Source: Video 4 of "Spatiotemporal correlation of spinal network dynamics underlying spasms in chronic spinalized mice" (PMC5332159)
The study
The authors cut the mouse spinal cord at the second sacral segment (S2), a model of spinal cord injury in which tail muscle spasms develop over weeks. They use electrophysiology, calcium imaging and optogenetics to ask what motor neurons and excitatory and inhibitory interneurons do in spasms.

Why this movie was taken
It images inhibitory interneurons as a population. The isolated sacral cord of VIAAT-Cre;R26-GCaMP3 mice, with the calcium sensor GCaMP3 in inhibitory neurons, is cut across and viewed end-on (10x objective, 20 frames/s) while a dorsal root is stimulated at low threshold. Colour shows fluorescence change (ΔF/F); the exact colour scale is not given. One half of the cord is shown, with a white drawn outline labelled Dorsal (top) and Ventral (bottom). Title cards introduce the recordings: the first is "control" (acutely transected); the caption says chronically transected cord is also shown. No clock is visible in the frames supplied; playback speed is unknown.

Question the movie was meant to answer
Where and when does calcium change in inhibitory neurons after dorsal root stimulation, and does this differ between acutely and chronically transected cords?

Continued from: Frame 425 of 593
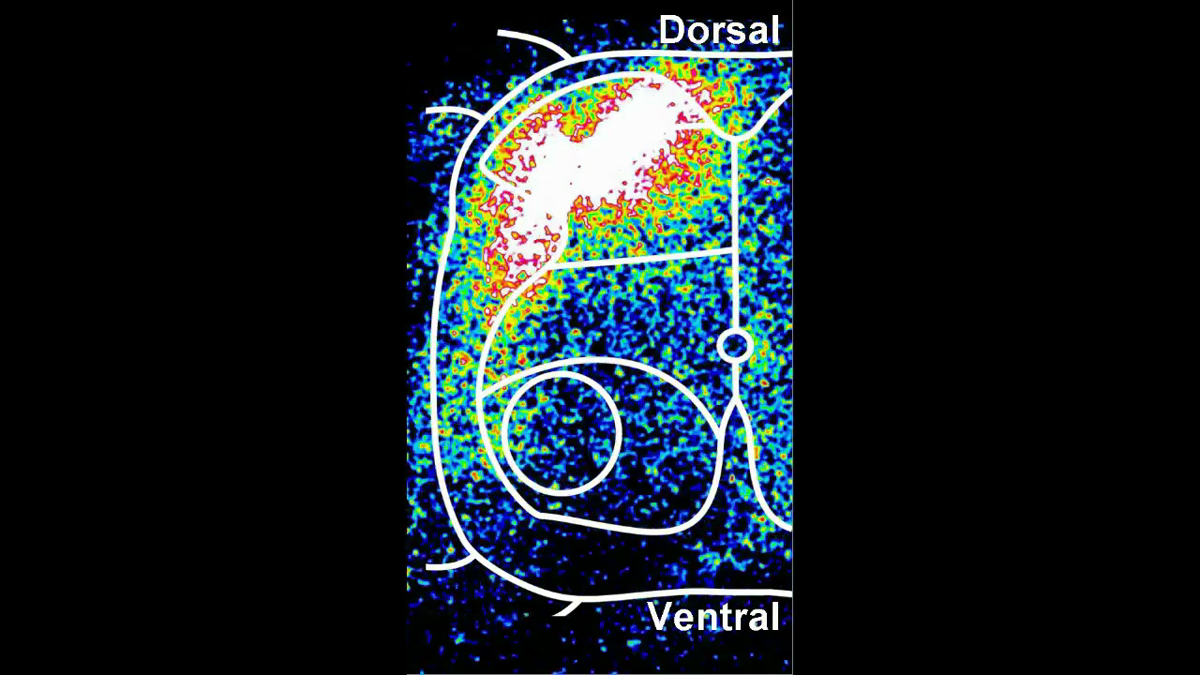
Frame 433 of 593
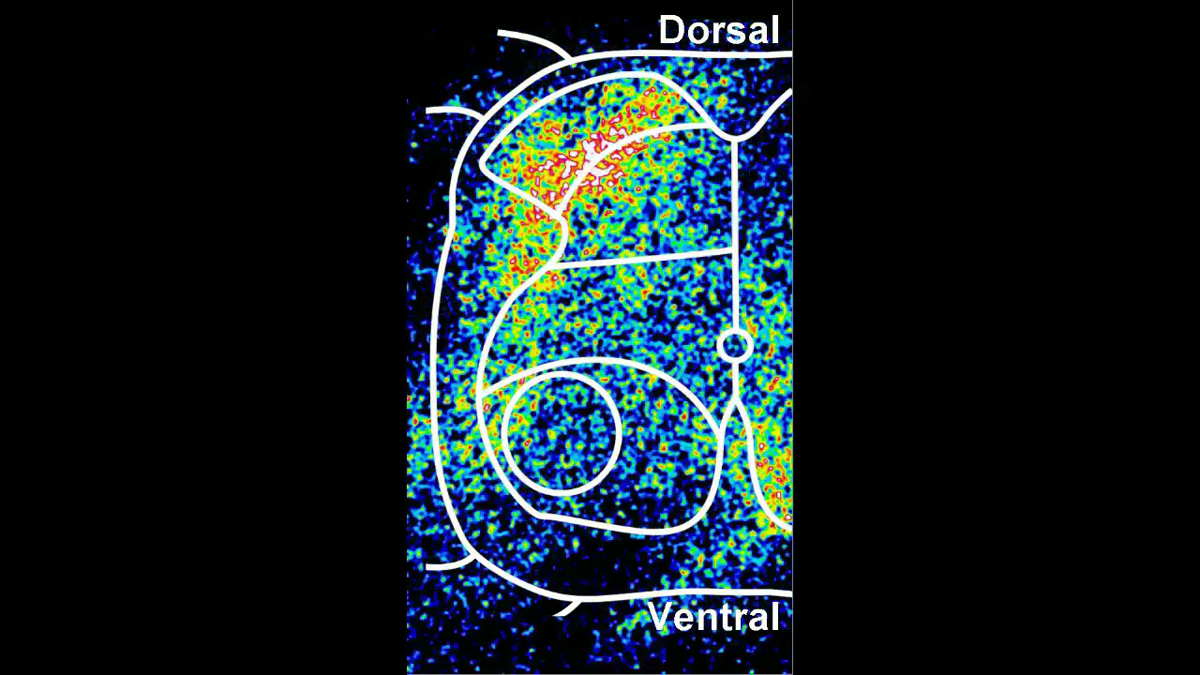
The lesioned cord's dorsal inhibitory neurons are now recovering while activity further ventrally persists or grows. The saturated dorsal band shrinks within a few movie frames to scattered remnants along the outer-deep border, and the lateral cluster fades with it. Firing has probably dropped sharply, letting calcium extrusion outpace entry.

Meanwhile, the intermediate zone and much of the ventral horn brighten modestly, the motor pool fills in weakly, mainly from its lateral side, and a distinct cluster builds just across the ventral midline, apparently in the opposite medial ventral horn. This delayed activity could come from polysynaptic relays, including commissural neurons that cross near the central canal, reaching inhibitory interneurons that shape motor output.

A fading dorsal source cannot easily light a growing ventral signal, so scatter is now a weaker explanation than I allowed at frame 425. Slight brightening beyond the ventral cord still leaves room for drift or movement, and the weak signal in the pool does not show effective inhibition of motor neurons.

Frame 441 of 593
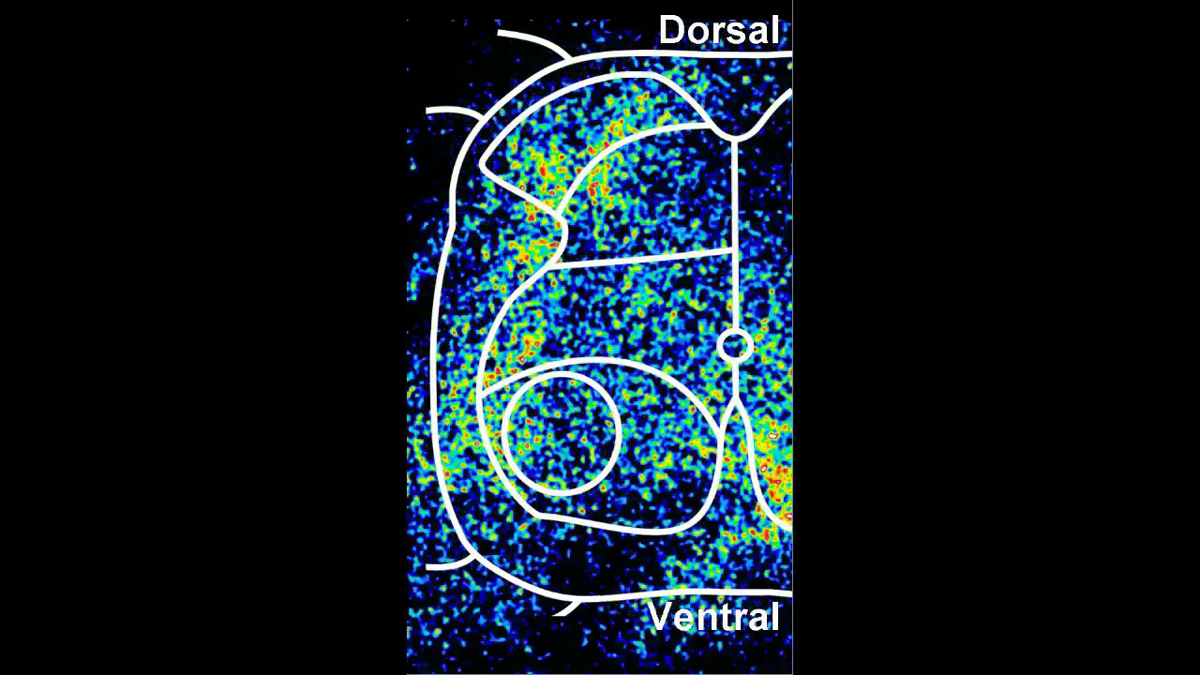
The lesioned cord's inhibitory activity has shifted its balance: the dorsal horn population is winding down while ventral activity reaches its height. The dorsal calcium signal drops out of saturation and fades almost frame by frame to moderate patches along the outer-deep border, and the lateral cluster weakens with it. Such a graded fall fits firing that has largely stopped, with calcium extrusion and GCaMP3 unbinding setting the pace.

The cluster in the opposite medial ventral horn instead strengthens and peaks, about 13 movie frames after the dorsal horn did, becoming the strongest focus. The near-side ventral horn and motor pool also creep up to their own weaker maxima, the pool brighter on its lateral side, and white matter near the ventral midline brightens. Because the same sensor is fading dorsally, its slow kinetics alone explain this poorly; continued polysynaptic drive, perhaps including commissural relays, is likelier, though slower local calcium clearance or tissue movement is possible, since signal also rises weakly beyond the ventral surface. The motor pool remains diffusely active, without its own cluster.

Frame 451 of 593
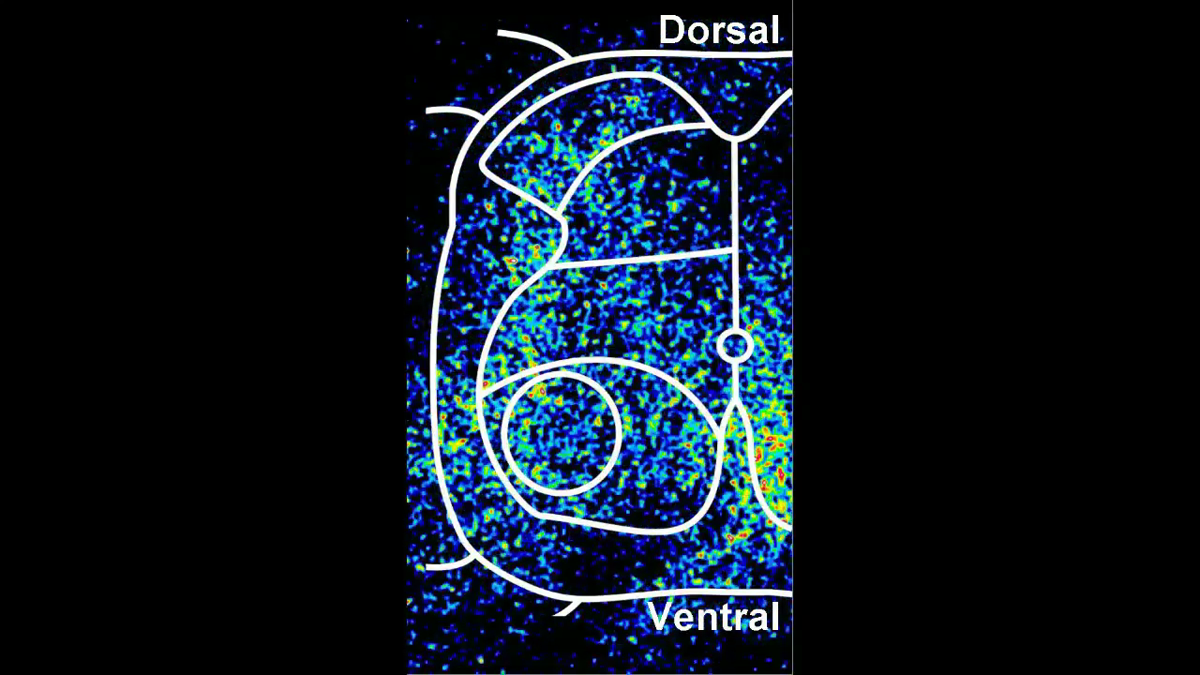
The lesioned cord's inhibitory network is now settling toward rest, but its last strong activity is ventral. Dorsal horn calcium drops mainly early in this interval, then declines more slowly to faint patches near the outer-deep border; the lateral cluster thins with it. This slowing tail fits firing that has mostly stopped, leaving calcium extrusion and sensor unbinding to finish.

The opposite medial ventral horn stays the strongest focus through most of the interval and only softens near its end, with weaker signal in adjacent ventromedial white matter. Its peak and decline both come well after the dorsal ones, supporting late polysynaptic drive, probably including commissural relays, over light scattered from the dorsal burst. The white-matter signal could come from inhibitory axons, but movement or out-of-focus light is possible.

Ventral horn activity on the near side also weakens modestly, and the motor pool still forms no cluster, so whether this late inhibition restrains motor neurons remains unknown.

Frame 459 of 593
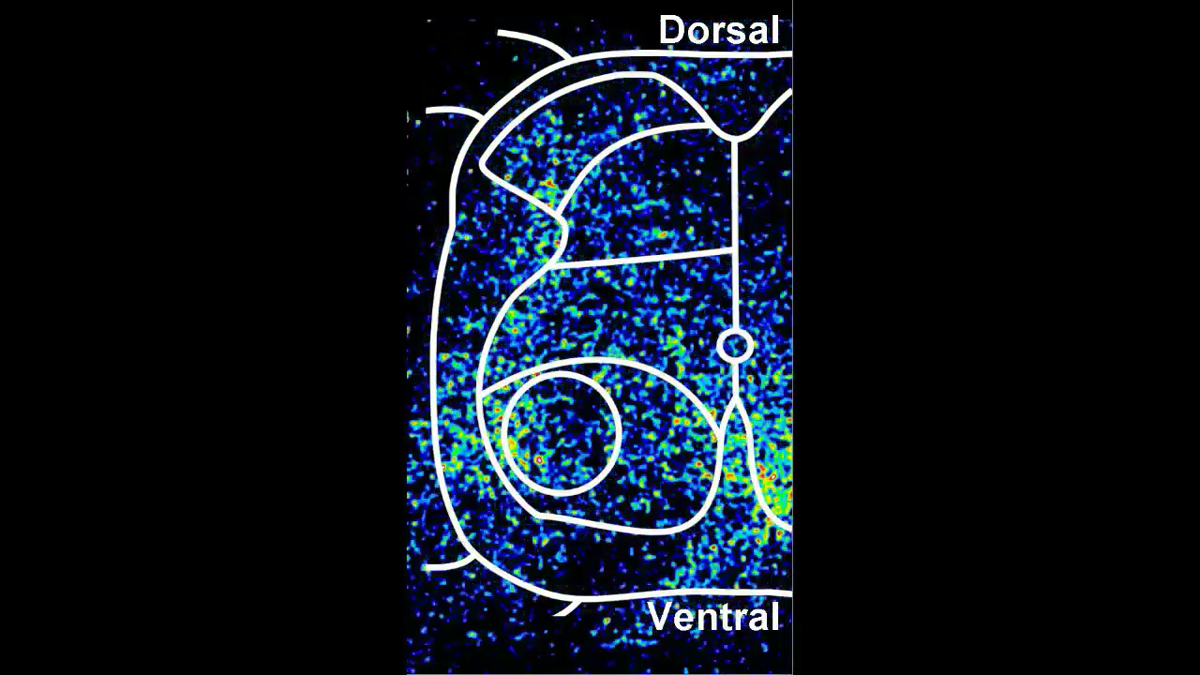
The lesioned cord's inhibitory network keeps relaxing, and the ventral populations are slowest to let go. Calcium falls gradually through the dorsal horn, lateral cluster and intermediate zone, leaving a small dorsal remnant near the lateral end of the outer-deep border. The opposite medial ventral horn also dims but remains the strongest focus, with weaker signal on the near side of the midline. Firing there has probably dropped too, or continues at a low rate as polysynaptic drive runs down, while calcium extrusion and GCaMP3 unbinding set the slow fade.

The lateral side of the motor pool stays about one and a half times as raised as its centre, continuous with the lateral ventral horn and white matter, as it has been since activity spread there. Individual points flicker, but this gradient persists, so lateral inhibitory cells, terminals or passing axons could be more active than those at the core. It is still not a distinct cluster.

Measured from marker onset, the control had faded by about half this delay. If both recordings play at similar rates this response far outlasts it, although a larger peak also takes longer to fade.

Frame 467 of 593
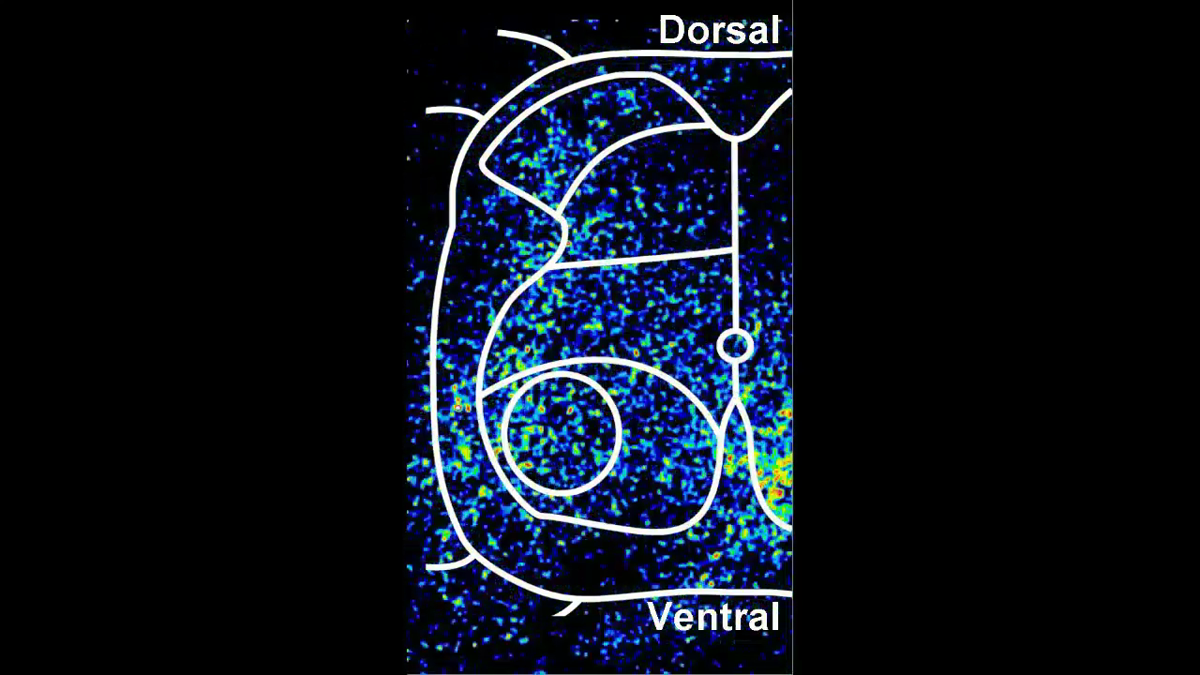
The lesioned cord's late inhibitory activity keeps waning slowly everywhere, with the opposite medial ventral horn still the strongest focus. That focus flickers from one image to the next, but on average it loses about a seventh of its signal, a similar share to the dorsal horn's loss over this interval. Over the longer fade its decay is slower than the dorsal horn's, by roughly 1.7 times, so it is a slow decline rather than a plateau. Some calcium entry may therefore continue there, from low-rate firing driven by residual polysynaptic or commissural excitation, perhaps helped by persistent inward currents. Slower local calcium clearance or a small tissue shift could look similar, and lateral white matter decays about as slowly.

The dorsal horn loses its small bright remnant at the outer-deep border, and the weaker signal in ventromedial white matter thins. In the motor pool, bright points change position, but the lateral side as a whole stays more raised than the centre. The pool's signal as a whole barely changes, so no late burst develops near motor neurons.

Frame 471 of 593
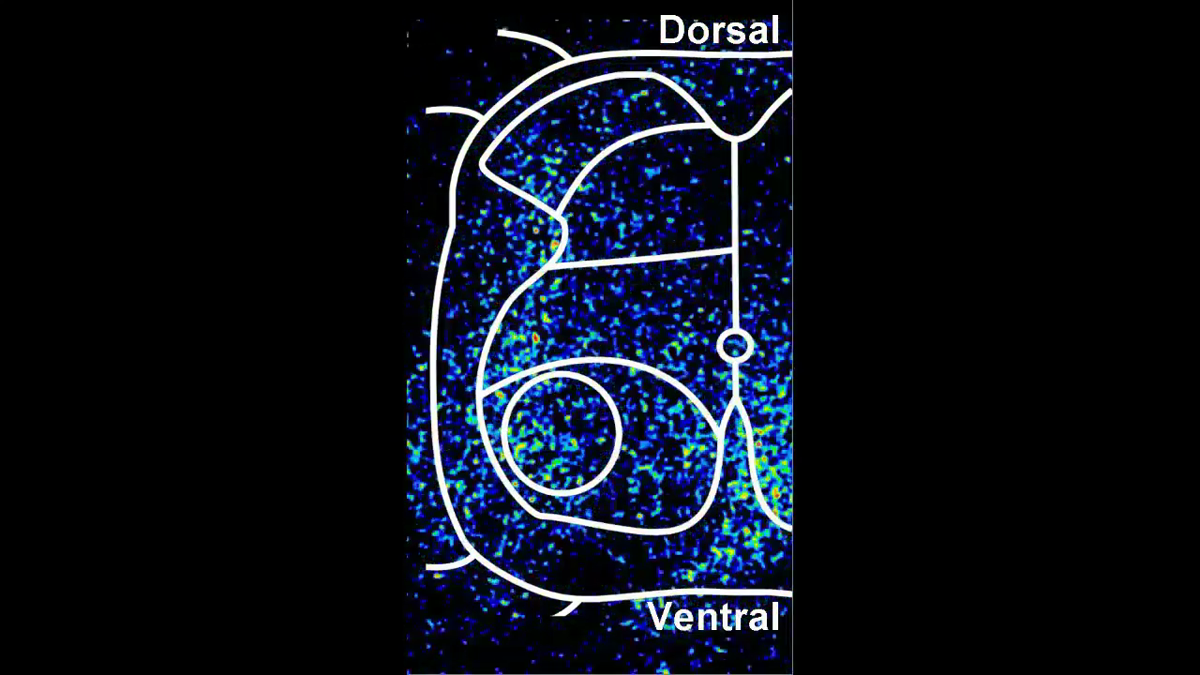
The lesioned cord's inhibitory network now starts to lose calcium faster, in all grey matter at once. The opposite medial ventral horn declines step by step over successive images, losing nearly a third of its signal but staying the strongest focus. The dorsal horn and intermediate zone lose a similar share, and lateral white matter more. Firing has probably dwindled as polysynaptic or commissural drive runs out, leaving calcium extrusion and GCaMP3 unbinding to finish. A quickening shared by grey and white matter is hard to ascribe to one circuit, however. A slow fall in overall brightness, or weak signal sinking below the bottom of the display, probably adds to it.

A weak strip persists from the deep dorsal horn's lateral edge toward the ventral horn, roughly where activity spread earlier, so calcium may be clearing last along that route. Signal in ventromedial white matter holds or rises slightly. The motor pool falls least on the near side and stays weakly and diffusely raised, more on its lateral side.

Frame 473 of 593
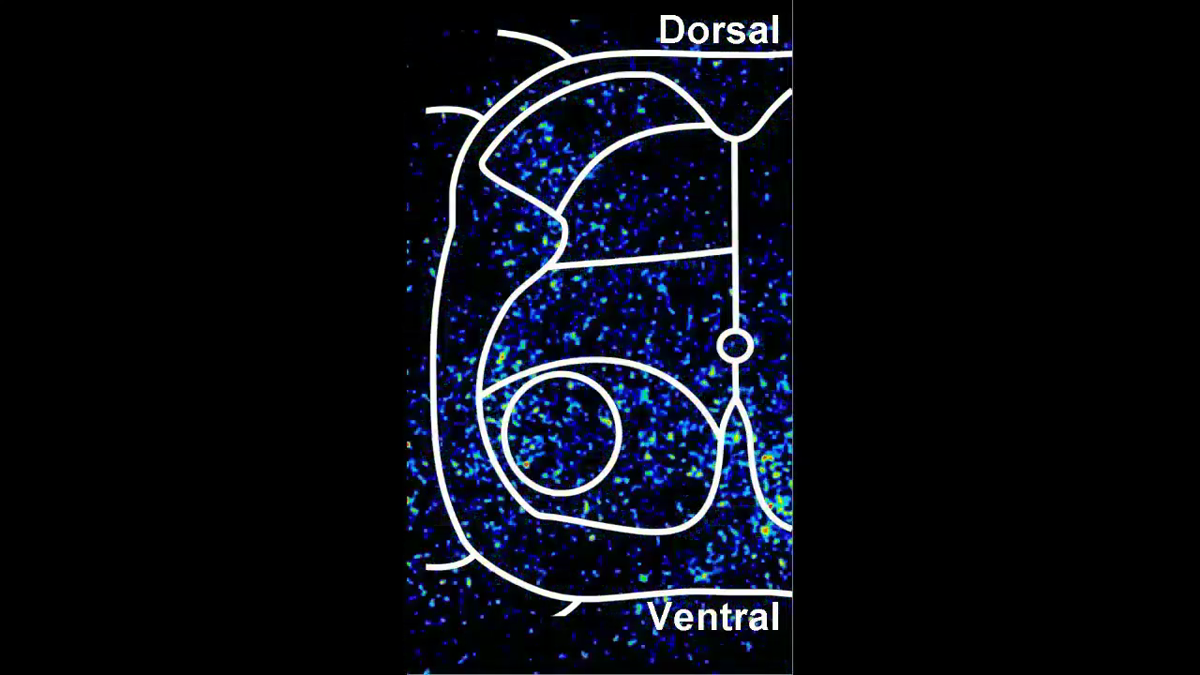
The lesioned cord's dorsal inhibitory neurons come near their resting calcium, while ventral regions are still raised but falling fast. Signal drops by a third or more in the dorsal horn, intermediate zone, near-side ventral horn, motor pool and white matter. The opposite medial ventral horn holds for one more image, then falls by about two fifths to scattered bright points, remaining the strongest focus.

Firing has probably almost ceased in the dorsal horn as polysynaptic drive runs out, with more calcium still to be cleared ventrally and across the midline. The fall is much faster than the earlier gradual decay and nearly simultaneous in grey matter, white matter and, more weakly, beyond the cord. It therefore probably includes a change in overall brightness, plus weak values dropping below the display's floor, and should not be read as a sudden synchronous shutdown of inhibition. The deep dorsal horn is nearly dark, and the motor pool holds only scattered points, with no sign of a renewed burst.

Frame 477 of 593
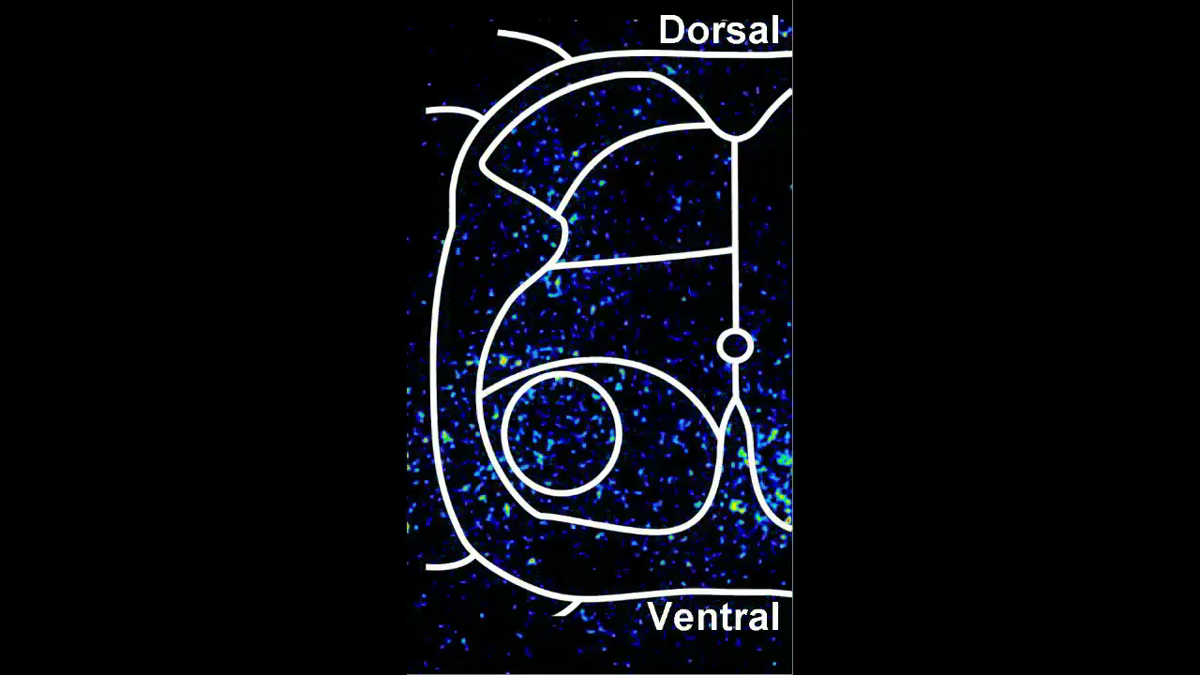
The lesioned cord's inhibitory network continues its rapid relaxation, leaving the opposite medial ventral horn as the only clear focus. Calcium thins across the near-side dorsal horn, intermediate zone and ventral horn, halving within four movie frames, and the medial intermediate zone is now almost dark. Firing there has probably largely ceased, with extrusion and GCaMP3 unbinding removing what remains.

The focus across the midline flickers slightly up, then dims along with the rest of the cord, ending at about a fifth of its peak. Such wavering fits noise over a steadily waning signal rather than separate bursts. Residual commissural or polysynaptic drive could sustain it, though slower calcium clearance or slight movement remains possible.

A small patch lingers at the lateral border of the intermediate zone and ventral horn, along the earlier route of spread. On the near side the motor pool now keeps more signal than the dorsal horn, but only as weak, scattered points that are falling, so no late inhibitory burst is detectable there.

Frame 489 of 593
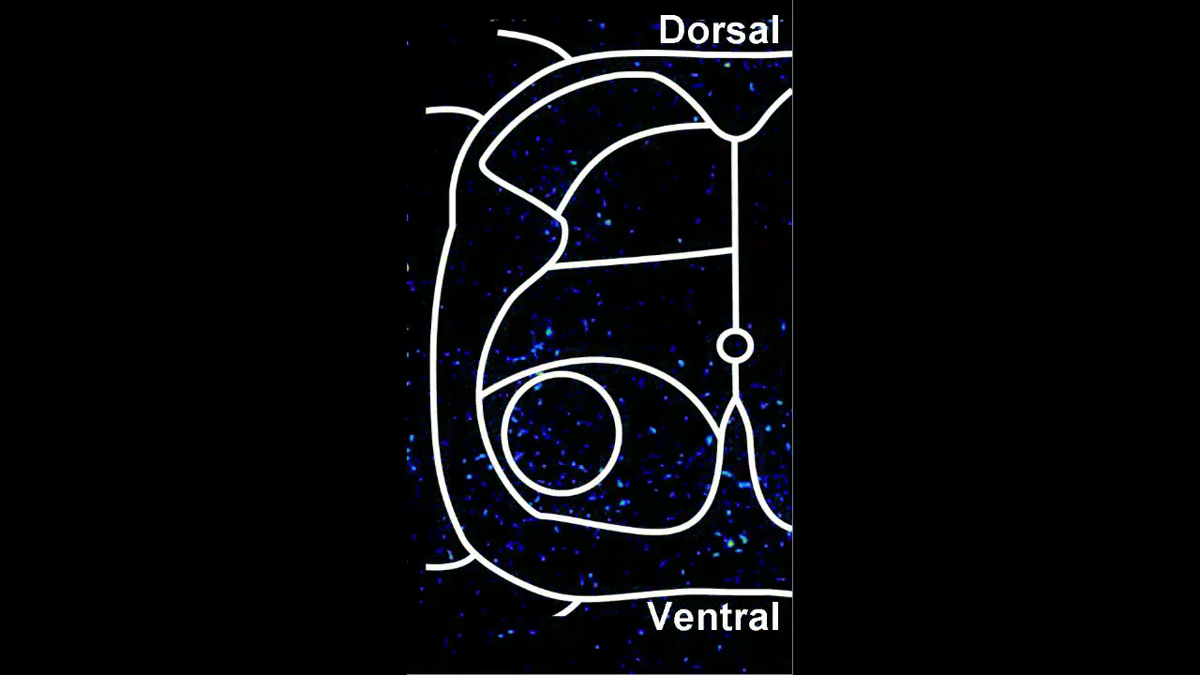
The lesioned cord's inhibitory network has now returned almost to rest, and its focus in the opposite medial ventral horn joins the rest of the cord. Calcium there fades in uneven steps until only dim scattered points remain. That wavering decline fits noise over a decaying signal: any residual polysynaptic or commissural drive has probably run out, leaving extrusion and GCaMP3 unbinding to finish.

The dorsal horn thins to sparse specks, as does the lateral border of the intermediate zone and ventral horn. The motor pool also empties gradually, yet it holds the longest of the near-side regions, for a time about as raised as the opposite focus. This is a slow tail of the earlier ventral activity, not a new burst.

The deep dorsal horn is now emptier than before the stimulus, although specks outside the cord are not. Firing there could be depressed after the burst, but grey matter was already losing specks before the stimulus, so bleaching or baseline drift is likelier. The response thus ends by itself, with no detectable rebound so far. Weak or sparse firing could still persist below GCaMP3's detection limit.

